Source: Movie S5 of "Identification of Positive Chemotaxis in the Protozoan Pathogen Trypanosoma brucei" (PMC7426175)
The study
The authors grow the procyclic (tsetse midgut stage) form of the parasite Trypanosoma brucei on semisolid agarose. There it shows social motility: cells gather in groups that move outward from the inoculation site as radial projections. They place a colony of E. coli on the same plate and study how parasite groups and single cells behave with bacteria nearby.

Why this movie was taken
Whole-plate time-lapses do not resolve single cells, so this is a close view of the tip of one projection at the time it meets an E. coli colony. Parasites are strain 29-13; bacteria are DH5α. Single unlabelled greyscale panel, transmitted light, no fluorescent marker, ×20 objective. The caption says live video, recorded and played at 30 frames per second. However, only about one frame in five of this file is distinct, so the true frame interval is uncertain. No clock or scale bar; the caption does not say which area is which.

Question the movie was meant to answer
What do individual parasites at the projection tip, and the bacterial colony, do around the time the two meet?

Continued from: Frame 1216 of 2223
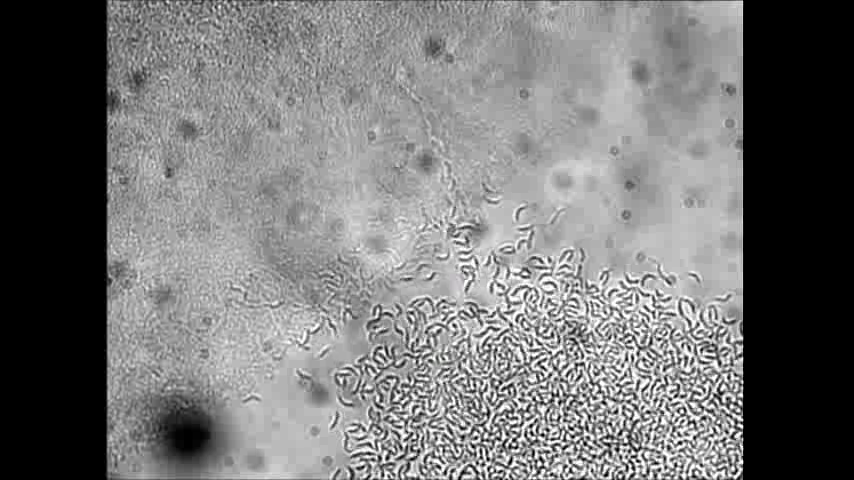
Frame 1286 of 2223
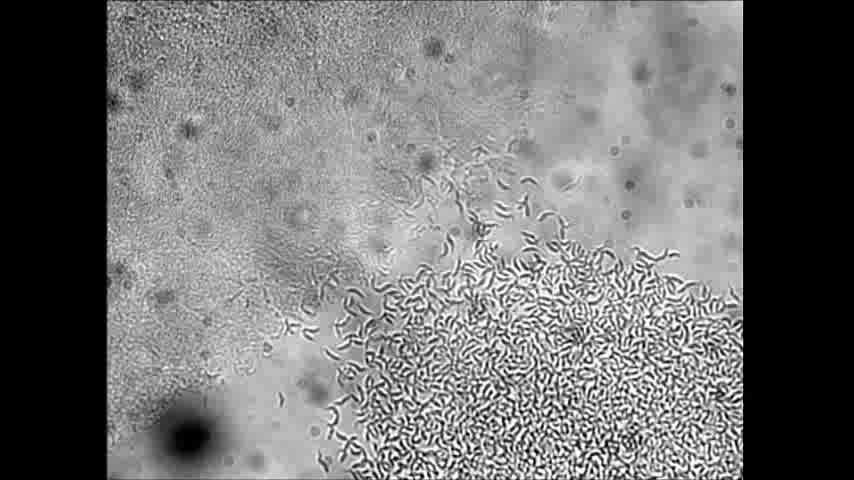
The parasites are packing into the space behind their scouts, so the notch facing the bacteria is turning from a loose fringe into continuous crowd. Cells swimming in from behind probably fill it, since this densification cannot come from plate movement. The front itself does not advance. Its shift of about one body length by about frame 1239 is matched by the bacterial grain, so it is plate drift; afterwards plate and front both hold while marginal cells keep bending and turning.

The thin line along the colony's border fades by about frame 1239, as image smoothing and loose cells cover the place, so it gives no sign of a column moving inward. The outlines inside the sheet beside the notch also become harder to see; those parasites may have dispersed, sunk among the bacteria or left focus.

Parasites remain at the colony edge without clearly recoiling. That argues against strong contact repulsion, but attraction is not separated from crowd pressure or a spreading fluid film. The fine-grained colony shows no clear retreat or clearing.

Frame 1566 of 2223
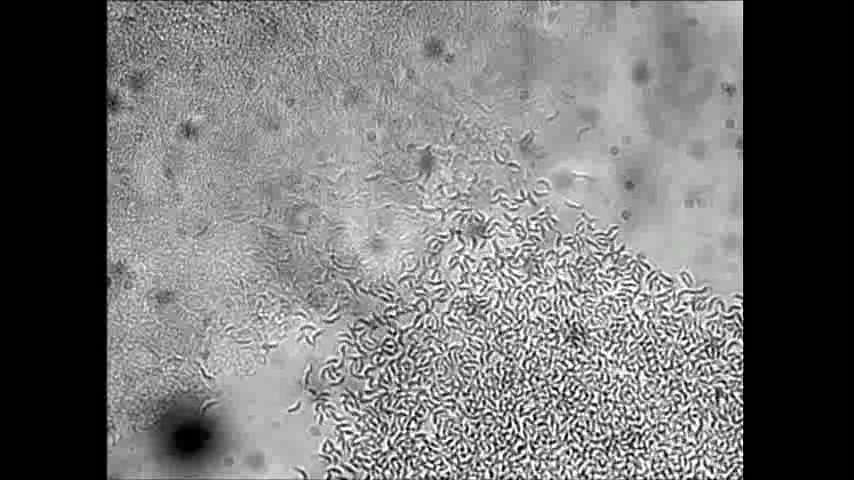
The parasites are now bridging to the bacteria along a broad front, and their cells increasingly overlap the colony's edge. The shoulder gains two to three body lengths, the notch about three and the lower flank about one, gradually, while the far margin and the colony's grain do not move. Plate drift therefore cannot explain this lopsided advance. The group gains ground several times more slowly than the fastest single swimmers, as expected if independently beating cells spread as a crowd.

Slender outlines now lie within the fine-grained sheet both ahead of the shoulder and beside the notch, and others have reached its lower border. Entry is therefore widespread rather than through one opening. The parasites look fainter there, probably because they lie among, above or below the bacteria.

Sustained one-sided movement without recoil favours attraction, perhaps to a bacterial product or pH gradient; in other work procyclic forms move toward alkali [PMC8807625]. A fluid film merging the two populations could also guide it. The bacteria ahead of the overlap show no clear displacement or clearing, so this looks like infiltration.

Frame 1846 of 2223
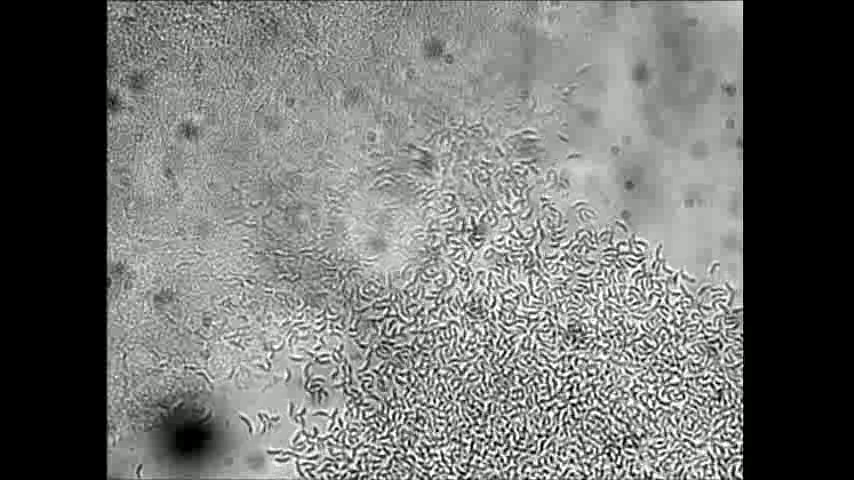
The parasites are turning their bridge to the bacteria into a broad zone of overlap, with cells from the crowd behind steadily filling space opened by the leaders. The notch closes further and the loose stream beyond the shoulder becomes nearly continuous. The lower flank gains one to two body lengths, while the far margin gains perhaps half. The colony border and fixed specks keep their relative positions, so the plate is probably still and this gradual, lopsided spread is real.

More slender outlines lie within the fine-grained sheet, at varied angles and in changing positions. These parasites are probably still beating their flagella, so bacterial contact does not visibly immobilise or repel them. No aligned column forms, as expected if independently swimming cells accumulate there.

Persistent recruitment on this side strengthens the case for attraction, although crowd pressure or a merged fluid film could also feed it. A few cells also stray beyond the projection's top, so the bias is not absolute. The bacteria show no clear displacement or clearing.

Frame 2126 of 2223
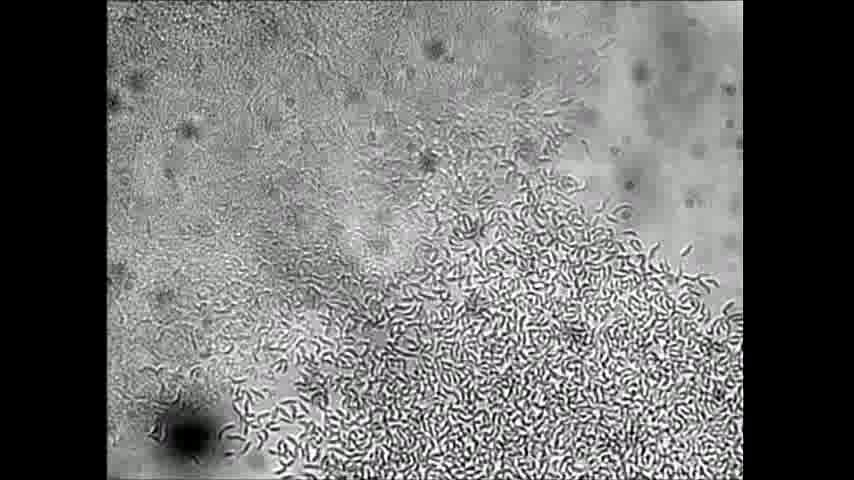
The parasites keep infiltrating the colony, and the lower flank is now the most active route. Its cells gain roughly four body lengths toward the bacteria, split evenly between the two halves of the interval. They fill much of the remaining gap and reach both sides of the large fixed speck, while the far margin does not move. The specks and the bacterial grain hold their relative positions, so this is probably swimming, not plate drift. At under half a body length per second in real time, this crowd is still slower than a lone swimmer, which fits cells that keep turning among neighbours.

Beyond the shoulder, several once-distinct parasites are replaced by fainter outlines reaching farther along the colony's border. They have probably entered or slipped beneath the bacterial layer, although a focus change could also dim them. Fine texture now appears between them as well. This may be bacteria stirred outward by beating flagella or by the merging fluid film, but blurred parasites could look the same.

The cells still point every way and do not recoil. Sustained one-sided entry favours attraction, though crowd pressure and wetting remain possible. I see no bacterial clearing.

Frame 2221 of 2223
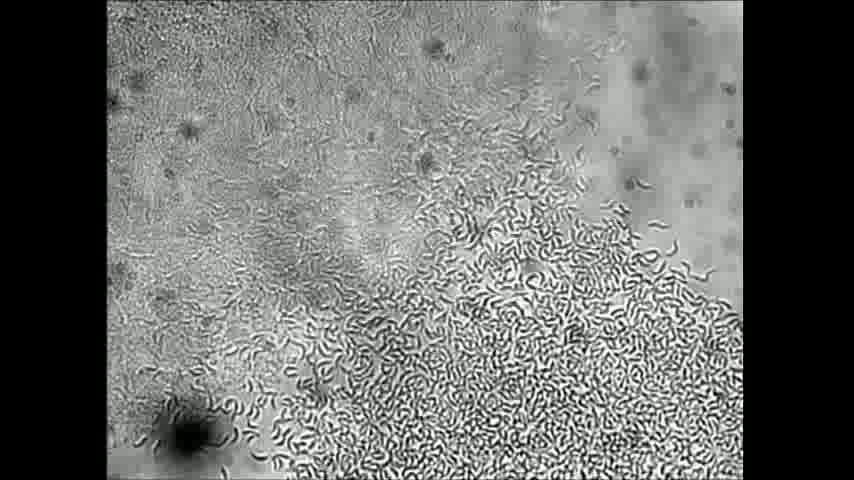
The parasites keep spreading into the bacterial colony while the crowd behind them largely stays packed. A few small cell-free pockets open just behind the shoulder in the last half second or so, but similar single pockets have come and gone there before and the crowd's overall density does not fall. Departing cells are therefore mostly still being replaced, and any loosening is local and brief so far. The far margin holds its place to within about a body length. More slender outlines lie within the fine-grained sheet, across the old notch and along the colony's outer border. Some may only have come into sharper focus, but their varied positions and bends suggest cells still swimming by flagellar beat, not trapped or killed on contact.

One parasite also leaves the opposite flank for bare agarose, so individual cells still explore away from the bacteria.

Over the whole movie, scouts give way to a stream and then to broad infiltration, without recoil. That one-sided sequence favours attraction, probably to a bacterial product or a chemical gradient, but a merging fluid film and crowd pressure are not excluded. The bacteria ahead of the overlap show no clear displacement or clearing, so their edge seems to be entered rather than pushed back.

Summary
Each procyclic trypanosome swims with its own flagellum, while crowding and probably the fluid film's edge hold the group together. Times assume real-time playback (74 s in total). For the first 17 s (frames 1–521), the projection stayed packed. Its cells bent and reoriented, and only scattered individuals entered the gap. These scouts swam at nearly one body length per second; one reached the presumed *E. coli* colony by 10 s (frame 306) and probably a second by 15 s (frame 446). Large shared shifts then, at frames 1036–1066 and again between about 1137 and 1239 were plate movements, matched by the bacterial grain wherever it could be followed. By 27 s (frame 801) the tip was advancing, most at the shoulder nearest the bacteria. By 35 s (frame 1036) a dozen or more cells had streamed from the shoulder, and by 40–41 s (frames 1191–1216) many probably touched or entered the colony. From 43 to 74 s (frames 1286–2221), with the plate still, the crowd filled the notch, advanced up to several body lengths on the bacterial side and spread broadly among the bacteria, while the far margin hardly moved. Parasites kept swimming in varied directions and did not recoil.

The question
The movie answers the parasite part clearly and the bacterial part only partly. Around contact, parasites leave the packed tip individually, mainly toward the bacteria (frames 801–1036), reach or enter the colony (1191–1216), and infiltrate it along a broad front without turning back (1566–2221). This argues against strong contact repulsion and favours attraction. It does not prove chemotaxis: this close view has no bacteria-free control, and the projection's existing course, crowd pressure or a merging fluid film could contribute. The study's other movies help. On plates without bacteria the projections fan out over the plate; on plates with *E. coli* several bend to the colony, and at lower magnification another tip also loosens first where it faces the colony and spreads into it. The colony appears to be entered rather than pushed back: its grain beyond the overlap stays in place to the end. Inside the overlap the grain cannot be followed, so local stirring or death would be missed.

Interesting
1. The group loosens on the side facing the bacteria (frame 1036), while the far margin stays packed. A bacterial cue may release cells from collective movement, or wetting may free them. In other work procyclic forms move toward alkali and early ones away from acid [PMC8807625], so a pH gradient is one candidate; nothing here reports pH. I am fairly sure of the asymmetry, not the cause. Tracking sparse fluorescent parasites beside live colonies, filtered bacterial products and plain buffer would separate these.

2. Scouts cross the gap well before the crowd moves, and they differ: two reach the colony edge (frames 306, 446), another follows its border (frames 521–801), and a flank cell probably rejoins the group (frame 486). In projections without bacteria, tracked cells stopped at the fluid border and turned back inside [PMC7987620], so crossing it may need a cue or a wetter surface. I am fairly sure of the tracks, unsure of the reason. Comparing how often cells leave with and without bacteria, at matched fluid depth, would test this.

3. Parasites remain mobile within the colony (frames 1846–2221), with possible fine grain between them at frame 2126. They may slip among or beneath the bacteria, perhaps stirring them. I am fairly sure of the overlap and unsure of the depth or stirring. Confocal imaging of labelled bacteria with motility-mutant parasites would test this.

